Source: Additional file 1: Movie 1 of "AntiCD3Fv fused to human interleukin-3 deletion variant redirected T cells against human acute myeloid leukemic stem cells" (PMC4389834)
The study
The authors built two fusion proteins, antiCD3Fv-⊿IL3 and a disulfide-stabilized version, each designed to bind CD3 on T cells with one part and CD123 (the IL3 receptor α chain) on acute myeloid leukemia cells with the other. They tested their binding, stability and effects in culture and in mice.

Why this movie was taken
It accompanies the cell-culture cytotoxicity tests. KG1a cells, a CD123-positive human leukemia progenitor line (5 × 10³ per well of a 96-well plate), were mixed with IL2 pre-activated human T cells at 25 T cells per KG1a cell, with the non-stabilized antiCD3Fv-⊿IL3 at 500 ng/mL. Larger cells are KG1a; smaller cells are T cells. Single greyscale panel, apparently transmitted light, Nikon Ti-e system; no fluorescent marker is mentioned. Filming began after a short time in the incubator. The caption gives one picture per hour, played at about 500 ms per frame, but the file's frame count may not fit this, so real timing is uncertain. No clock or scale bar is visible.

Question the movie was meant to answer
How do the T cells and KG1a cells behave over time when kept together with this fusion protein?

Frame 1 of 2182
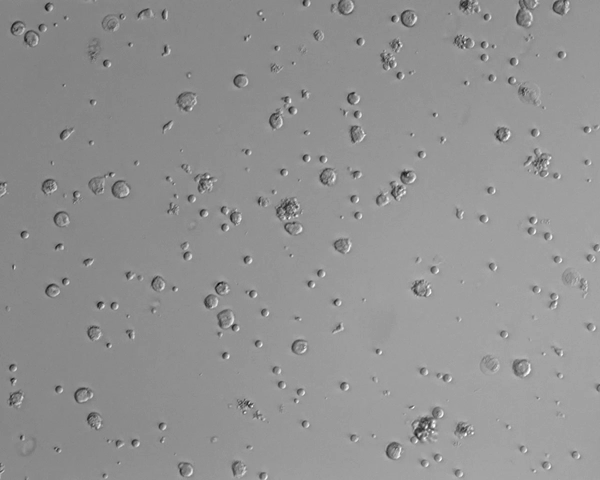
This culture pits human T cells against KG1a leukemia cells, with a fusion protein meant to tether them: its antiCD3 part should grip the T cell receptor complex and its IL3-derived part CD123 on the leukemia cell. A T cell normally kills only after its receptor recognizes peptide-MHC. In other bispecific systems, bridging CD3 to a tumor antigen bypasses that step, clustering CD3 at the contact and triggering release of perforin and granzymes into the target. The movie asks whether these T cells find, hold and kill KG1a cells.

At this point engagement looks sparse. Many KG1a cells, the large ones, are still round with smooth outlines, and most T cells lie singly between them, although a few small cells already touch large ones. Most T cells are round, but some are elongated or irregular, the polarized shape expected of crawling, activated lymphocytes; one frame cannot show movement.

Some damage is already present. Several large cells are knobbly, granular clumps, consistent with blebbing, dying cells or debris, and a few are pale, swollen ghosts, suggesting lost membrane integrity. Because the cells were incubated before filming, this could be early killing or death carried over from culture and handling; the frame cannot separate them.

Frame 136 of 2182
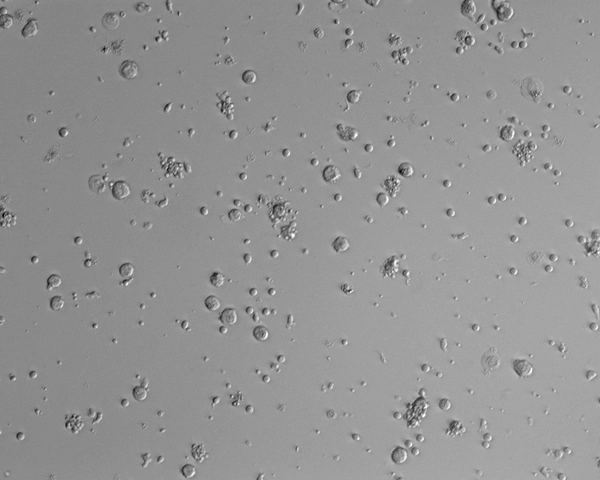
KG1a cells are now dying during filming, so the damage is not only carried over from before. In the first captured step, two of the four KG1a cells near the lower left edge are already replaced by clusters of small knobs. The clearest case is the KG1a cell just below the large central clump: it stays round and smooth for most of the interval, then breaks into knobs within one captured step, and a second in the upper centre, with small cells beside it, seems to break up in the same step. This abrupt blebbing and fragmentation fits apoptosis, in which caspases activate ROCK1 and actomyosin contraction tears the cell into bodies. Granzyme B delivered by a T cell is a likely trigger, but no granules or caspases are visible here.

Killing is selective so far: several KG1a cells remain round, even some touched by T cells, so contact alone does not guarantee death. T cells have moved between pictures and some are elongated, suggesting continued searching. Without a no-fusion-protein control, spontaneous or nonspecific killing remains possible. The later stillness reflects repeated pictures, not paused cells.

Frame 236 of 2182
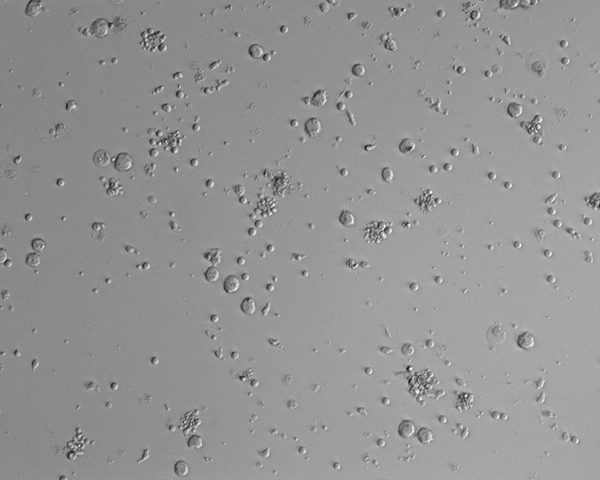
Killing continues one KG1a cell at a time. In the group of four leukemia cells below centre, the uppermost has shrunk into an irregular, knobbly body, while its three neighbours keep round or oval outlines. In the large clump near the lower edge, a smooth KG1a cell still sits among the knobs partway through the interval; by the next distinct picture it is gone and the clump is wider and wholly knobbly. In that same step a smooth round cell of KG1a size newly appears just below, beside the lower-edge KG1a cell, so the cell on the clump may well have come loose rather than died. The clump may mix apoptotic bodies with gathered T cells, which look alike at this size.

The staggered deaths fit a contact-dependent mechanism, in which each target's fate depends on when a T cell engages it and how much damage accumulates, but differing KG1a sensitivity would look similar. An elongated T cell now lies beside one surviving KG1a cell without clearly touching it, so engagement there is unproven. The whole field jumps by a little more than one KG1a width in a single step, so only T cells that change position relative to neighbours count as moving.

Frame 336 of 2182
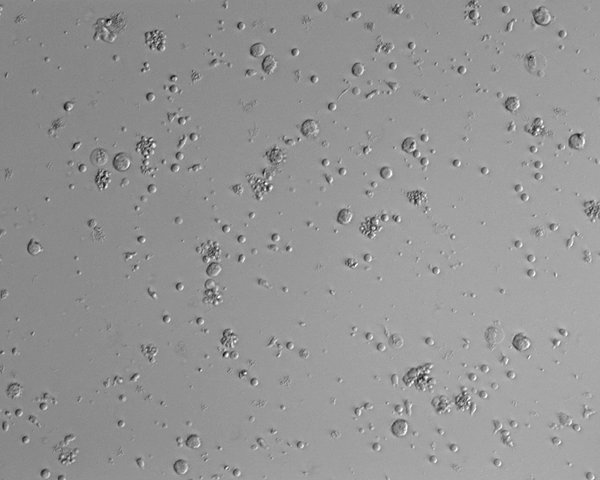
KG1a killing has spread through the central group of four: two of the three leukemia cells that were smooth in the last note have died. Midway through the interval both are lumpy and covered in blebs, and by the next distinct picture they are clusters of separate knobs. This sequence fits apoptosis, in which blebbing driven by actomyosin contraction precedes break-up into bodies. One was the KG1a cell beside the elongated T cell. Two small round cells now lie against its remains, so T cell killing is plausible, but the lethal contact was not captured.

The last smooth KG1a cell survives between its dead neighbours, which argues against a purely diffusible toxin and for cell-by-cell delivery, though it may simply be more resistant. Elsewhere, a smooth cell at the upper left has collapsed into a ragged, lobed mass, and one of the pair below the large lower clump has apparently moved up beside it and turned knobbly, while its partner stays round.

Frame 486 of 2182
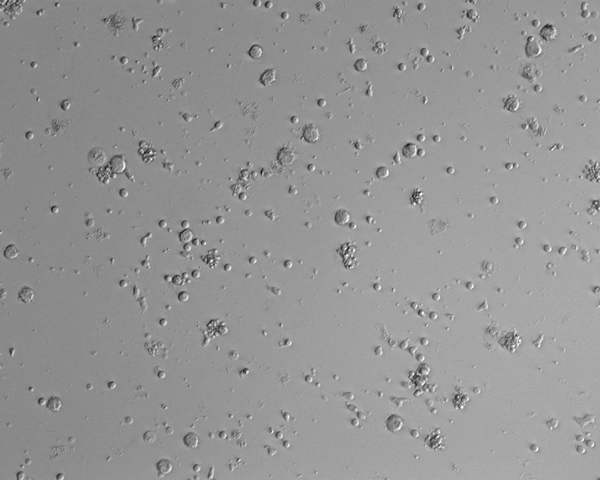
Killing goes on, but the system is now also accumulating dead cells that fall apart. The KG1a cell beside the pale ghost at the lower right, smooth in the last note, has become a cluster of knobs, consistent with apoptosis. Older remains are loosening: the clump left of centre has scattered into smaller bodies. This fits secondary necrosis, in which uncleared apoptotic bodies lose membrane integrity, as expected where professional phagocytes are probably scarce. At the upper left, the ragged mass has left the place where it lay, and a knobbly cluster turns up near the field's edge in the same step, probably the same corpse displaced. The granular residue left behind is older, because it already lay beside that cell while the cell was smooth.

The apparent survivor of the central four has shifted off its dead neighbours and stays round, now with several small cells, probably T cells, around it. At the left, an elongated T cell presses its end against another intact KG1a cell. These contacts could be early synapses before a lethal hit, or failed engagements. The smooth KG1a cell near the lower edge persists too, so killing remains incomplete and asynchronous.

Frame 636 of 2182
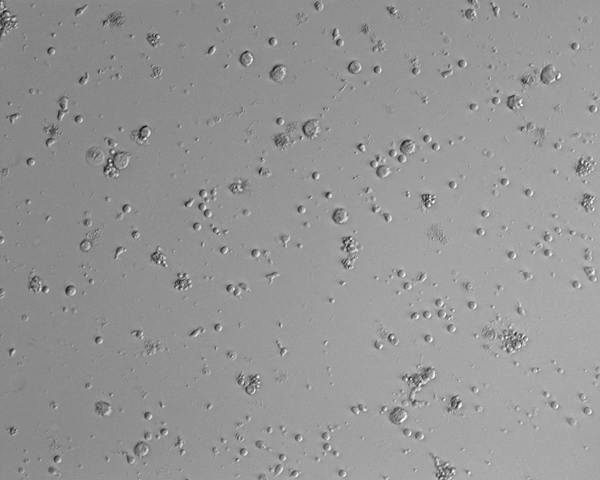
The leukemia population keeps thinning through separate deaths rather than a collective collapse. At the far left, a rough-surfaced KG1a cell becomes a knobbly cluster, consistent with apoptosis, and ends with a small cell, probably a T cell, beside it. The survivor of the central four is no longer recognizable among clusters of knobs; it probably died, though movement across the field makes its identity uncertain.

Older dead material is changing as well. In the upper-centre pair, the lower member is what remains of the large central clump, which was knobbly from the start of filming. It first looks round with a granular fringe, then by the next distinct picture is a small, dense remnant beside pale residue. Swelling, shedding and shrinkage of a corpse fit apoptotic remains passing into secondary necrosis, so this is decay rather than a new death. Its partner, an intact KG1a cell, keeps its large round body.

Contact still does not predict death. The KG1a cell that the elongated T cell was pressing remains round, and that T cell has left, so the encounter was not lethal so far. Several small cells, probably T cells, now gather around the intact pair right of centre, suggesting engagement without visible killing yet.

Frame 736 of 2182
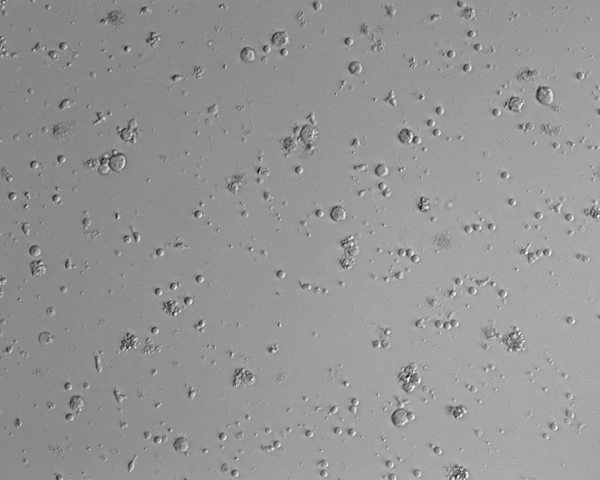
T cells keep sampling KG1a cells, and many encounters end without visible killing. The intact pair right of centre is still round, although most of the small cells gathered there have left. One now touches the upper cell and two lie just below the other. Toward the right edge, a loose group of round and irregular T cells forms, then is rearranged into short rows by the next distinct picture, consistent with active migration and brief contacts.

Other targets look newly engaged or damaged. The surviving KG1a cell of the upper-centre pair stays smooth until mid-interval, then acquires a ragged, knobbly fringe. These could be its own blebs or attached T cells, so death is not established. The body at upper left, beside the larger clump, also turns lobed, but it sits on the remains of a KG1a cell that had already broken up, so its knobs may be old apoptotic bodies rather than a new death. By contrast, the large upper-right KG1a cell regains a smooth oval outline after looking irregular, so surface distortion alone need not mean death. Near the lower edge, a probable T cell now presses against the persistent smooth KG1a cell, which remains intact.

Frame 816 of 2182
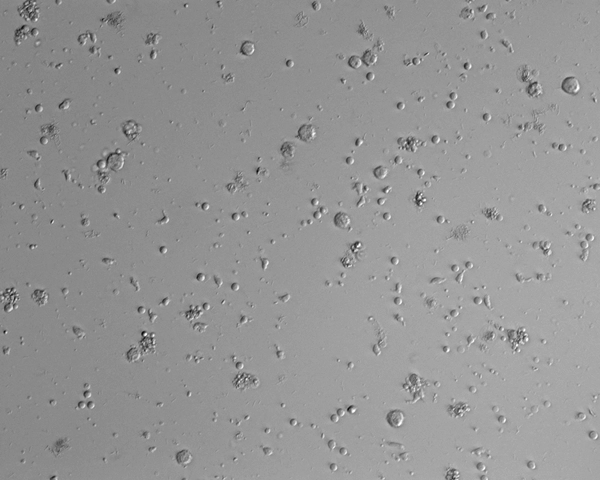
A T cell contact now precedes a KG1a death more convincingly than in earlier encounters. The upper cell of the intact pair right of centre has a probable T cell against it in two successive distinct pictures, then becomes a cluster of knobs in the next. Its partner stays round although small cells lie close by. This fits apoptosis after a sustained synapse delivering perforin and granzymes, but the hit itself is invisible and the target already looked rough.

Other encounters remain non-lethal. The smooth KG1a cell near the lower edge is intact, and the T cell pressing on it has left. The survivor of the upper-centre pair has lost its ragged fringe and is round again, so the fringe was more likely attached cells or debris than fatal blebbing. The large upper-right KG1a cell becomes pointed, then rounds up, a reversible shape change.

Many T cells are elongated or angular and keep changing neighbours, so active searching probably continues despite accumulating debris.

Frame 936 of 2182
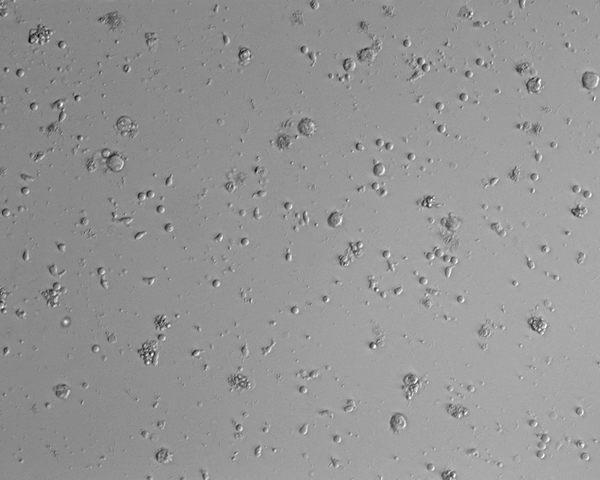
KG1a cells keep dying one by one, with two long-lasting targets now failing almost together. The solitary KG1a cell left of the upper-centre pair stays smooth until late in the interval, then by the next distinct picture is small and lobed. A rounded KG1a cell near the lower left edge turns knobbly in the same step. Both fit apoptotic blebbing, but neither shows a clear T cell contact beforehand. The lethal contact may have fallen between pictures, or death may have followed earlier accumulated damage or been spontaneous.

Several KG1a cells, including the large upper-right cell, remain intact. The persistent smooth cell near the lower edge gains a ragged margin, which earlier examples show can be reversible.

Right of centre, T cells gather in a small group below a pale swollen body and granular residue, probably secondary necrosis. Others are elongated and rearranged, so motility persists even where the nearest material is already dead.

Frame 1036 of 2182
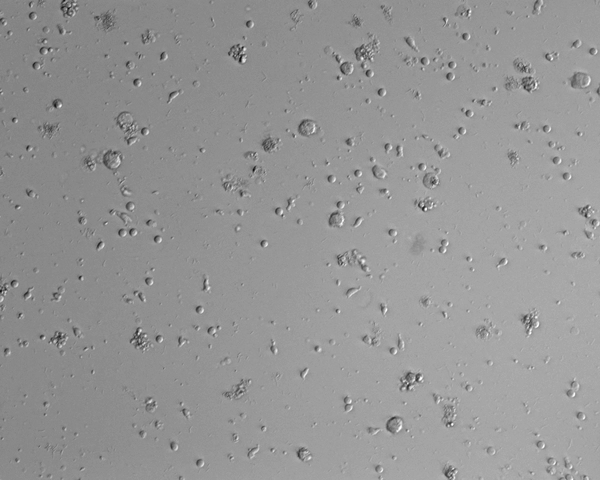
Another KG1a cell has broken up beside an apparently healthy neighbour. Near the top, the larger of two adjacent leukemia cells turns from a rounded body with attached granules into a knobbly cluster, while the smaller stays smooth. The solitary cell that had become lobed is now wholly fragmented, confirming its death and fitting completed apoptosis.

Right of centre, a pale, round body holds a dark granular core. It is probably the swollen body noted earlier, now displaced past the adjacent clump, with its residue left as a faint smear. A distended membrane around collapsed contents fits secondary necrosis, although a cell lying on top could look similar. The T cells gathered beneath it have largely dispersed, so dead material probably does not hold them for long.

The persistent KG1a cell near the lower edge loses its ragged margin and is smooth again, another reversible surface change. An elongated T cell lies close by without proven contact. The large upper-right cell becomes angular but stays whole.

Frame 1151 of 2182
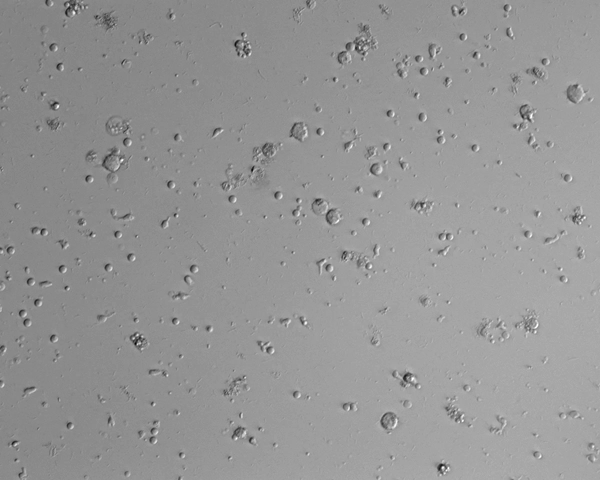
Little new killing is evident; the main change is that damaged KG1a cells progress while several long-lived ones hold out. At the upper left, the leukemia cell with granules along its lower side spreads into a broad, pale ghost with granular contents by the next distinct picture. This fits lost membrane integrity, whether secondary necrosis after apoptosis or direct lysis. Its neighbour below stays large but gains a ragged margin and a pale round body beneath it, perhaps a bleb; earlier fringes were reversible, so its death is not established.

The swollen body with a dark core changes position in each of the three steps, by up to several cell widths, ending beside an intact KG1a cell. It is probably loose and carried passively, so that new pairing need not be an interaction.

The large upper-right cell briefly lies beside a lumpy, rounded leukemia cell, then separates, still whole. That neighbour still has a coherent outline under its lumps, so attached cells, debris or blebs are all possible. The persistent lower-edge cell also survives. T cells keep changing neighbours and shapes, so the remaining targets may be resistant or simply not yet effectively engaged.

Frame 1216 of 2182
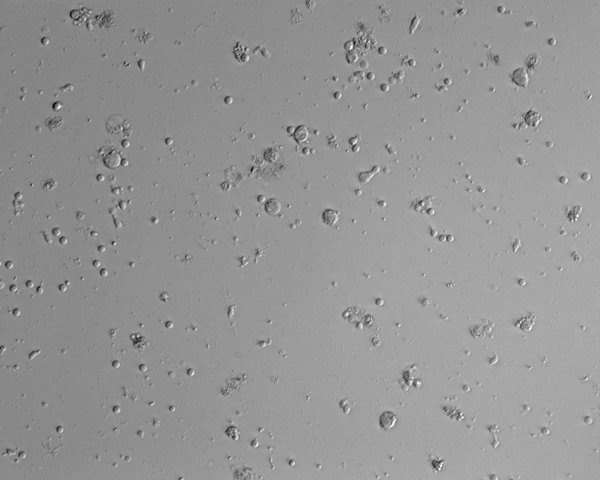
KG1a cells show no clear new death in this short step, and several targets again withstand contact. The rounded leukemia cell below the large upper-right KG1a cell carries more lumps around its edge, but its round core is still visible, so attached cells, debris or early, possibly reversible, blebs fit as well as apoptosis. The large cell now lies beside a granular corpse and is teardrop-shaped but whole, so it keeps deforming without dying.

The KG1a cell at upper left has lost much of its ragged margin and the pale body beneath it; it is round with a small cell, probably a T cell, touching it. The upper-centre survivor is round too, with a probable T cell at its side. These may be new engagements, but no damage follows yet.

The supposed swollen body has left its neighbour and now looks like a smooth, intact cell with a small cell alongside. If it is the same body, its dark core was probably a T cell lying on top, weakening the earlier secondary necrosis reading.

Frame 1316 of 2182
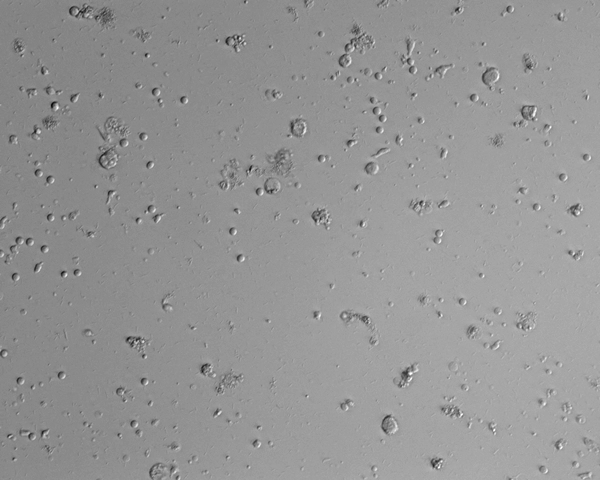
KG1a killing continues, with one leukemia cell dying in stages. The intact cell right of centre, the loose body's former neighbour, first becomes lumpy on one side and by a later distinct picture is wholly a cluster of knobs, fitting apoptotic blebbing followed by fragmentation. No T cell is clearly attached beforehand, so the trigger is unproven. At upper left, the KG1a cell that had a probable T cell touching it turns coarsely lobed, perhaps early apoptosis after that contact, though surface changes have reversed before.

Older remains also shift: the rough round body on the granular smear left of centre looks spread and diffuse in the last picture. Loosening by secondary necrosis would fit, but a single picture cannot show that the break-up is lasting.

The upper-centre survivor loses its flanking small cells and stays whole. The large upper-right cell rounds up away from the corpse, and the lower-edge cell persists. The cell below the large one is compact again with fewer lumps, so its knobs were attached cells or reversible blebs rather than fragmentation.

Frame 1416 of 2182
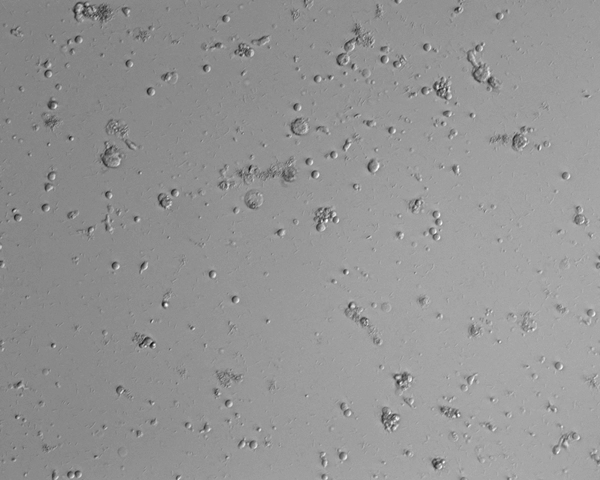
A long-persistent KG1a target has finally died. The lower-edge leukemia cell, intact since the start of filming, withstood earlier T cell contact and repeatedly recovered a smooth margin; it now becomes a cluster of knobs within one captured step, fitting apoptosis. No attached T cell is evident in the picture before, so delayed damage, a missed contact and spontaneous death all remain possible. The large cell on the residue left of centre turns paler and granular, perhaps losing membrane integrity.

Other targets hold out. An elongated T cell lies against the smooth KG1a cell right of centre, then is gone, leaving it oval but intact: another encounter without visible killing. The upper-centre survivor keeps a largely smooth margin, and the upper-left cell has not fragmented, weakening my early apoptosis reading. The large upper-right cell is now ragged, with an elongated structure attached, possibly a T cell, and a corpse alongside, but it remains whole. Small round cells also gather on the knobbly corpse right of centre, probably T cells, so some engagement is spent on dead material.

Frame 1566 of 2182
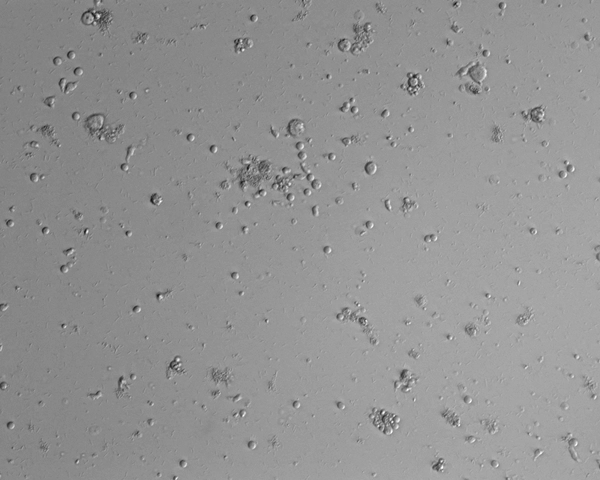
The culture is now mostly remains, a few resistant KG1a cells and still-moving T cells, with little clear new killing. The pale, granular leukemia cell on the residue left of centre is no longer distinguishable. It probably lost its membrane integrity and collapsed into that debris, although detachment is possible. The nearby knobbly corpse has shifted against the same residue, with small round cells, probably T cells, scattered and lined up around it. Adhesion to dying material or residual fusion protein could favour such gathering, but passive crowding would look similar.

Surviving targets still deform and recover. The KG1a cell right of centre becomes pear-shaped with a small cell near its tip, then rounds up intact as that cell leaves. The upper-centre survivor grows a spiky fringe that then shrinks, and the large upper-right cell stays whole despite attached pointed structures. The upper-left cell, once coarsely lobed, is again broadly rounded beside debris, so its lobes were not terminal blebbing. Low CD123, weak synapses or intrinsic resistance could explain such survival.

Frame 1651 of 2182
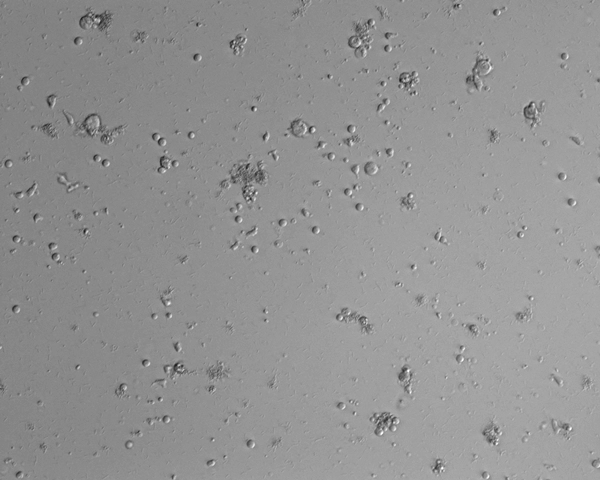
The T cells are still searching and re-engaging the few surviving KG1a cells, but no new leukemia cell death is clear. The small cells that had lined up around the corpse by the central residue have scattered, while the corpse itself has shifted to the residue's lower edge. Their gathering there was therefore temporary, and any adhesion to dead material was weak or the crowding passive.

Beside the smooth KG1a cell right of centre, a small cell has taken a teardrop shape with a thin tail pointing away from any clear contact. This is probably a T cell trailing a uropod, the rear extension of a crawling lymphocyte; the target stays round. The upper-centre survivor now has a probable T cell against one side and a ragged margin, which has reversed in this cell before. The upper-left and large upper-right cells also persist, the latter with lobed material attached. Contact is still available to these survivors, so failed synapses or resistance remain plausible, but CD123 levels cannot be read here.

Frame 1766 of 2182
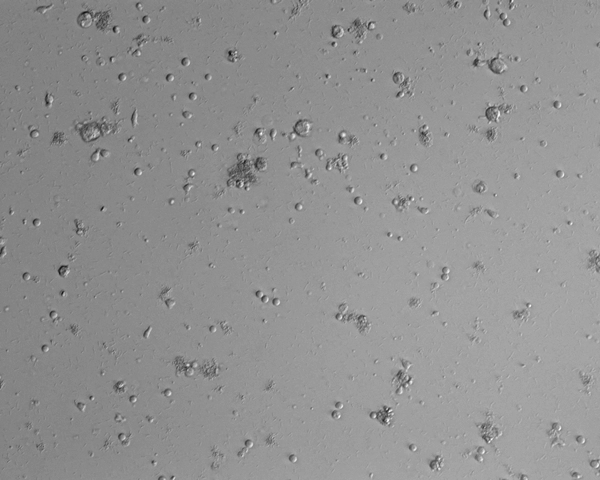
KG1a cells are probably still being lost, though this late it is a trickle. The smooth cell right of centre, which outlasted several T cell visits, is replaced by two touching round bodies. They are nearly equal, each wider than the T cells nearby and about three quarters as wide as the single cell was, so the KG1a cell may have divided; a T cell attached to a shrunken target is less likely but possible. By the next distinct picture that pair is gone, and a knobbly cluster lies nearby. Apoptotic fragmentation would fit, but displacement makes the identity uncertain and no lethal contact is seen. In the same step, a compact body at the lower left gives way to granular residue with small cells on it, consistent with secondary necrosis.

Other targets hold out. The upper-centre survivor is again smooth, with small cells now on its opposite side, so T cells have probably exchanged places without killing it. The large upper-right cell briefly carries a stalked, bulb-ended attachment, possibly a stretched T cell, then rounds up whole. The left-hand KG1a cell, rounded until mid-interval, becomes angular and coarse, but its earlier recoveries argue against calling it dead.

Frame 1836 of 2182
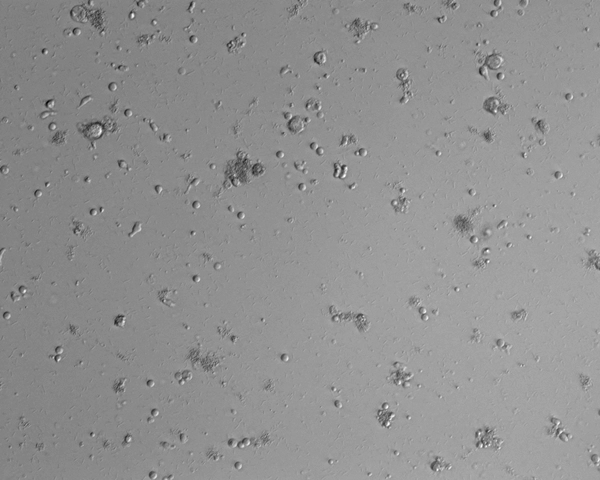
T cells are still moving among the few remaining KG1a cells, which mostly recover or resist, and no further loss is established. The left-hand KG1a cell, angular and coarse last time, is round with a smooth centre again inside its ragged skirt, so that distortion was not terminal. The upper-centre survivor stays whole with small cells, probably T cells, at its margin. The large upper-right cell also stays round, although a teardrop-shaped cell, probably a polarized T cell, now lies against it.

Right of centre, a pale-haloed body with a dense core has left its place, and a similar haloed body lies a few cell widths away, so it probably moved rather than lysed. A dark, fuzzy granular mass has also arrived nearby. It is clearly wider than that body, and the faint residue that was already there is unchanged, so loose debris that settled is likelier than a cell breaking up on the spot.

At the lower left, the round cells between two patches of residue have moved off, leaving the dead material more diffuse. T cells therefore do not appear to be held there, and continued contact without visible killing again suggests weak synapses or target resistance.

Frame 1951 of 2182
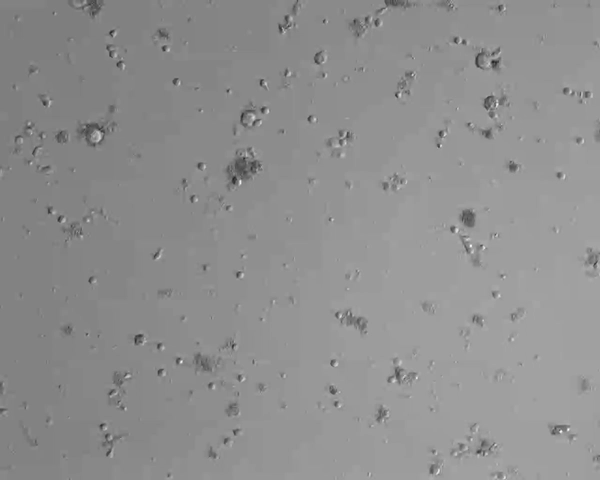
T cells keep contacting the last KG1a cells, which mostly survive, so late killing remains slow. The large upper-right leukemia cell is drawn into a pear shape, with an elongated cell, probably a T cell, stretched between its narrow end and a knobbly body. By the next distinct picture it is rounded again, with dark lobed material on one side. The KG1a cell below it stays round although a small cell lies against its lower edge in both pictures, so even repeated contact has not visibly killed it.

One loss is possible: the round body above a branched chain of small cells gives way to a column of knobs, fitting apoptosis, though the cells may simply have rearranged. The upper-centre survivor now lies farther left, intact beside small cells, probably by passive displacement.

The dark granular mass has persisted, with small cells strung below it. Fine granules are blurred by the softer image, so their apparent loss is not evidence of clearance.

